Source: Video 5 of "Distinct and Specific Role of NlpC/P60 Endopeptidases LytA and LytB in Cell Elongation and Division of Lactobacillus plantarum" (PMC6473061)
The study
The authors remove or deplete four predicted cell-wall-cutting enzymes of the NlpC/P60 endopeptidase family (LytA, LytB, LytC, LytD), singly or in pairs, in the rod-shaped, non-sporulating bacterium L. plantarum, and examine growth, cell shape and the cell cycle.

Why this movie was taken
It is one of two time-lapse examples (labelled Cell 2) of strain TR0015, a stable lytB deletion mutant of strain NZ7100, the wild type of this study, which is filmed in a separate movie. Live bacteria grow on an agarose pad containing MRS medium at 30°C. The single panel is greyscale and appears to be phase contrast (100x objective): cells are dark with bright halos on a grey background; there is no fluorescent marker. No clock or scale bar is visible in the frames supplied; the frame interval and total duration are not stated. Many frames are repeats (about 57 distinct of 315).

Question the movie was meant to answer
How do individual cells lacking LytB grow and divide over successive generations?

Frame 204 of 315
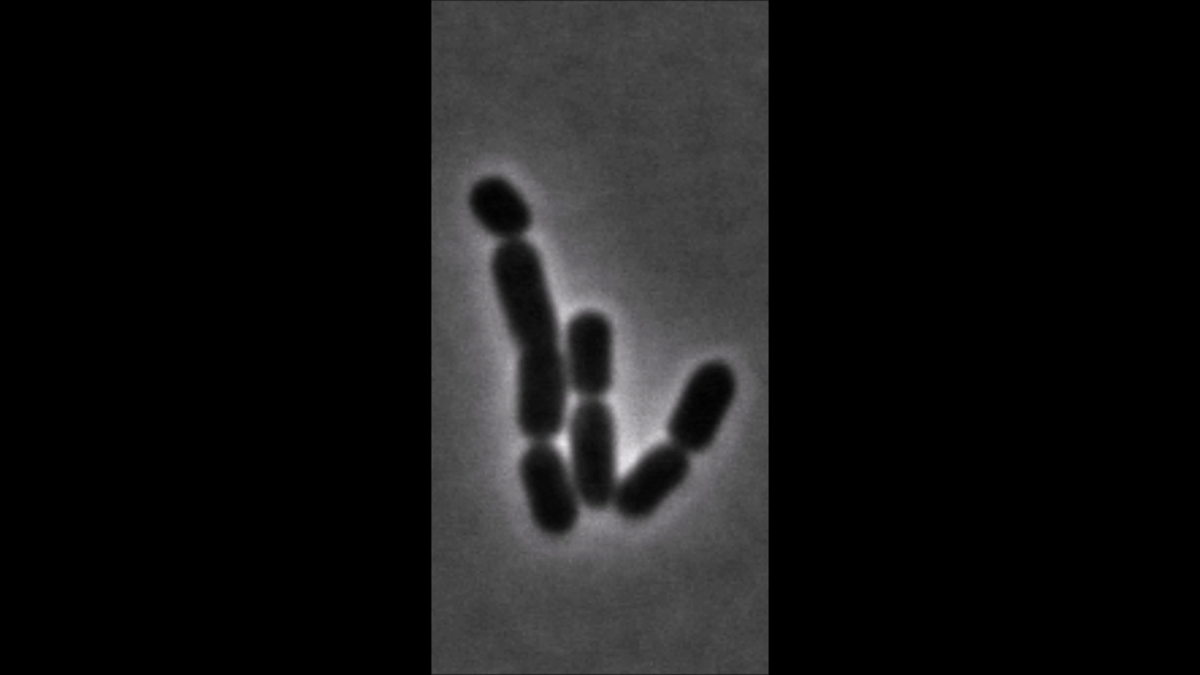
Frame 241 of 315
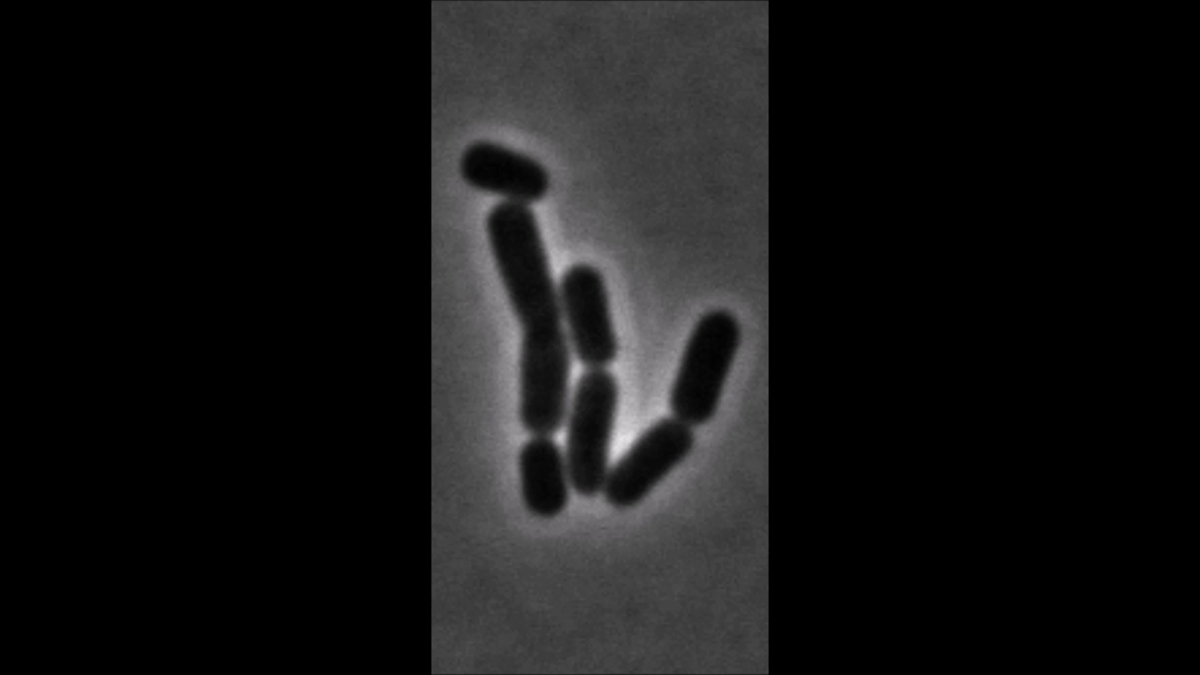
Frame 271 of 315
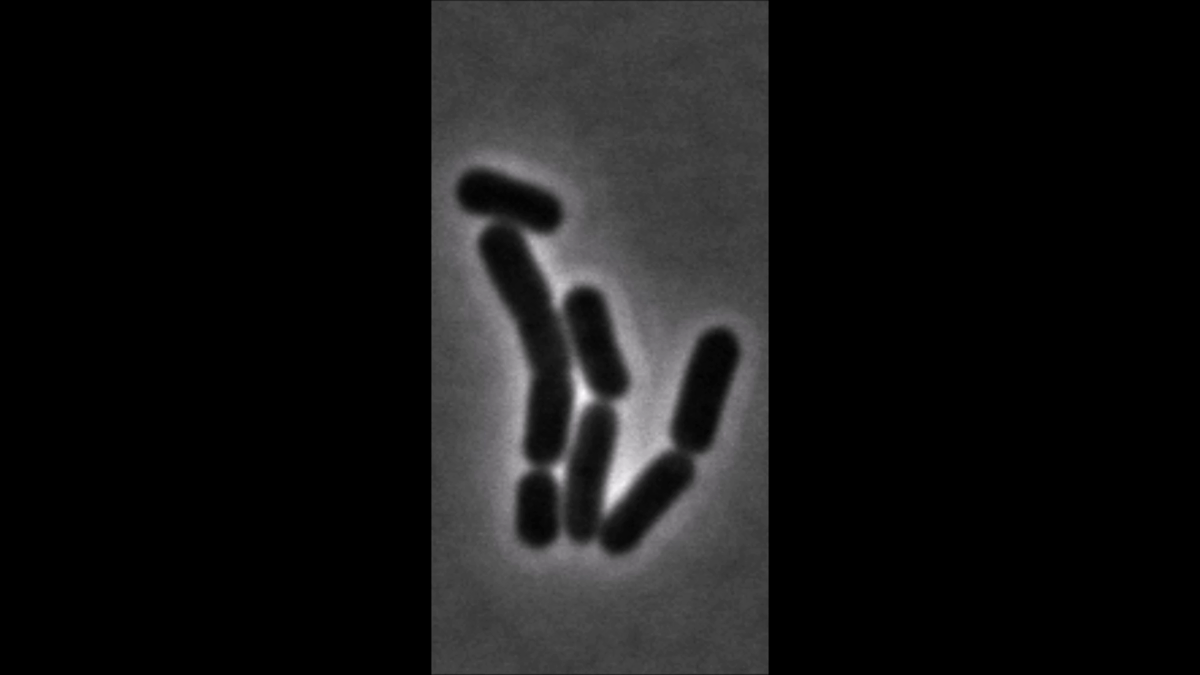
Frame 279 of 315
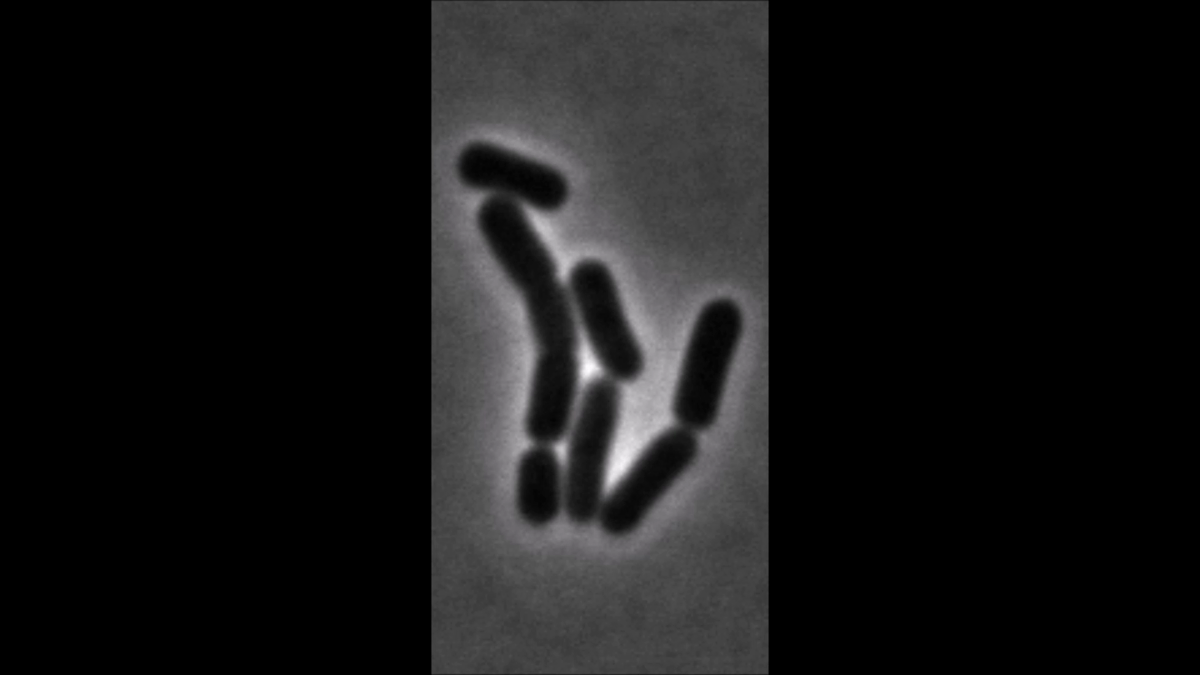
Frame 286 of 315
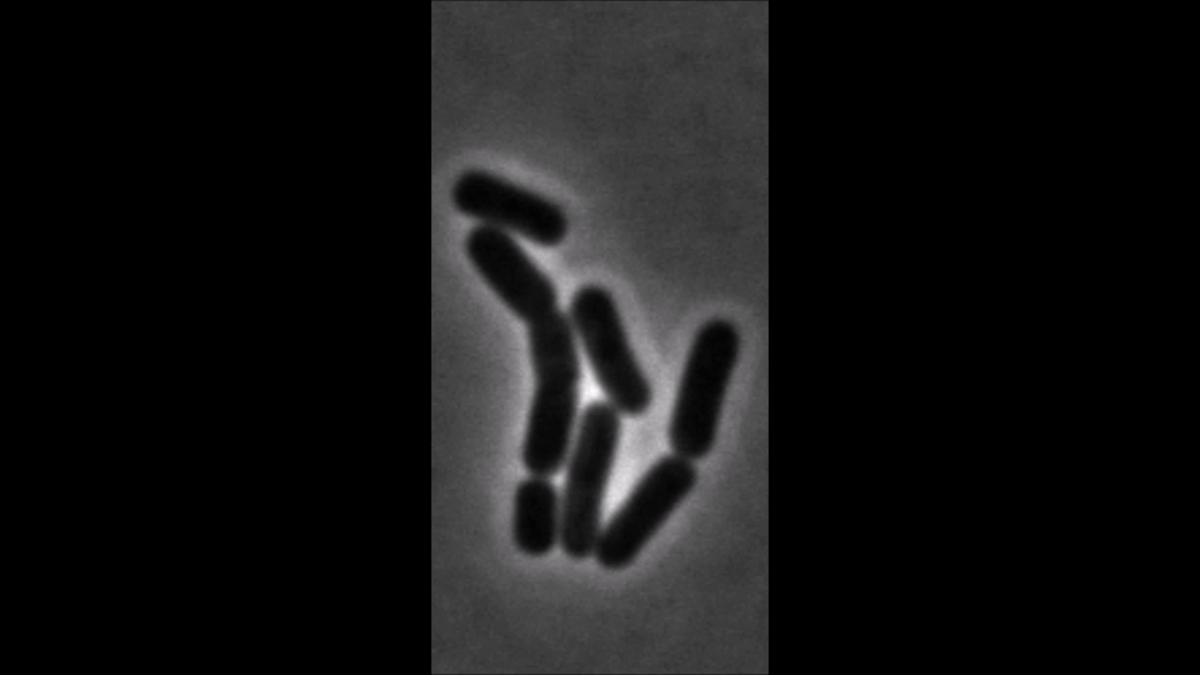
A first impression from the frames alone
Neighbouring chain compartments contract abruptly, one after the other, and stop growing without lysing. Seen: the lowest segment shortens by about a seventh between 204 and 212. It also looks narrower and darker afterwards (compare 203 with 212-238), then stays short. The next compartment keeps lengthening until 256, then shortens by a similar fraction and darkens by 265. Narrowing together with shortening argues against tilt alone and for real volume loss, as when a turgor-stretched wall relaxes. Established: elastic walls shrink when turgor falls, and water loss raises phase density. Inference: damage at or near their shared neck, for example from mis-regulated septal cutting, may have depolarised or leaked one compartment and later its neighbour. The delay would fit two sealed compartments failing separately. The other lytB example is reported to show no such event, so it may be rare or incidental.

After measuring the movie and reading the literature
Two neighbouring bacteria abruptly shorten and darken
In one chain of bacteria lacking the wall-cutting enzyme LytB, 2 of 8 compartments, joined end to end, each suddenly lost about 15% of their visible length and darkened, about 35 minutes apart, and the first never grew again during the film.

What cannot be tested comes first. These files hold one focal plane and no membrane dye, so turgor loss, leakage and the role of the shared neck are all inference. The one test that was offered against tilt, narrowing, came out negative: fixed-threshold widths changed by about 2%.

What is seen concerns 2 of 8 compartments in one chain, in 1 of 2 lytB movies. The lowest compartment (L) had grown from about 76 to 96 px and had just paused. Between frames 204 and 211 it fell to 80.5 px and stayed there for the remaining 65 min or so. The compartment joined to it (M) grew to 114.5 px, then fell to 96 px between 256 and 264. Segmentation agrees: 15-17% of length and 17-20% of area. At M's step only M darkened, and the compartment above it did not shorten. With about 5 min between images the steps lie about 35 min apart. "Stops growing" holds for L; M may creep upward afterwards.

The size of the step is not unique by itself. A tracker returned five other losses in this movie that look like segmentation splits, not all checked; only the two events darken by four grey levels or more. Whole-colony area shows neither event.

Loss of turgor with water loss, before lysis, is the best reading at about 60%. E. coli walls shorten by about a tenth without turgor, and the wall is thought to stretch mainly along the cell, so shortening without narrowing is possible. Tilt keeps about 20%. It needs about 40 degrees, L's pole did not blur at its step, M's edges sharpened and M lies between joined neighbours; but L's pole did blur later. The L/M neck opened around L's step, in one case only, and a random second failure would strike M one time in seven. A shared-neck cause is not shown.

No clear case was found in wild type or lytB Cell 1, where three tracker hits were viewed and dismissed. Both have few cells. Thirty-eight hits in the three disordered movies were not individually checked.

The source paper states that some small lytB cells stop growing and lyse and shows it in Supplementary Fig. 9. It does not describe a shortening step or failing neighbours, and Fig. 6B ends at the image before L's step. This is most likely the start of that known arrest, caught in one chain. What remains new is small: some non-growing cells may be small because they shrank.

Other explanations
1. Tilt or change of height, about 20%.
For: shortening and darkening without narrowing is what tilt predicts; L's pole blurred later.
Against: the step needs about 40 degrees and 0.6-0.9 um of rise (inference from lengths and the 2 um bar); the free pole of L did not blur at its own step (30-60 grey width 4.0 to 3.5 px); M's side edge sharpened (10.9 to 15.2), whereas L's change (8.25 to 9.4) is within its earlier range of about 8-11; M lies between two joined neighbours; L stopped elongating.

2. Boundary shift or segmentation, about 5% for L, about 10% for M.
For: the M/U waist is shallow and moves by several px.
Against: total L+M+U fell 302 to 292 px and 344 to 334 px at the two steps, and the L/M neck is sharp.

3. Other physiological arrest with shrinkage, or active shortening, about 10%.

Trigger, separate from the above: light, drying, inherited defect or shared-pole damage are all untested. Other compartments kept growing, so it is not a global medium shock.

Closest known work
Nearest, opened: PMC6473061 (source). Same strain and movie; small lytB cells stop growing, then lyse. Left as new: the step of shortening with darkening in 2 compartments, and their succession in joined neighbours. No lysis is reached here.

PMC8418109 (opened, passages): E. coli shortens on hyperosmotic shock and more on detergent lysis. Differs: imposed treatment, Gram-negative.

PMC3869158 (opened, passages): E. coli that leak GFP yet stay phase dark after hypo-osmotic shock. Differs: imposed shock; no stepwise shortening in the passages read.

PMC13729185 (opened, passages): B. subtilis small growth-arrested cells that later lyse in ytr operon mutants. Differs: genetics; no one-step contraction in the passages read.

PMC10336097 (not opened; abstract only): lysis after wall-synthesis perturbation in B. subtilis.

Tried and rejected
- Whole-colony dark area as detector: misses both events (+3.1% and +0.6%) and falls elsewhere with focus and threshold. Not usable.
- Automatic tracking in six movies: recovers both events (-14.9%, -18.5% Feret) but gives 5 other hits here, 1 in Video_4, 2 in Video_1, 10 in Video_2, 11 in Video_6 and 17 in Video_7. The 3 hits in Videos 1 and 4 were viewed and are constricting or separating cells. A few unchecked hits in Videos 2 and 7 darken by 3-4 grey levels and cannot be excluded as similar events.
- Narrowing: not supported at fixed thresholds.
- Frame 234 row of a check mis-assigned compartments and was ignored.
- Searches for spontaneous one-step contraction in chained bacteria found no direct match; the search covers titles and abstracts only.
- A focus, volume or dye test cannot be made from these files.

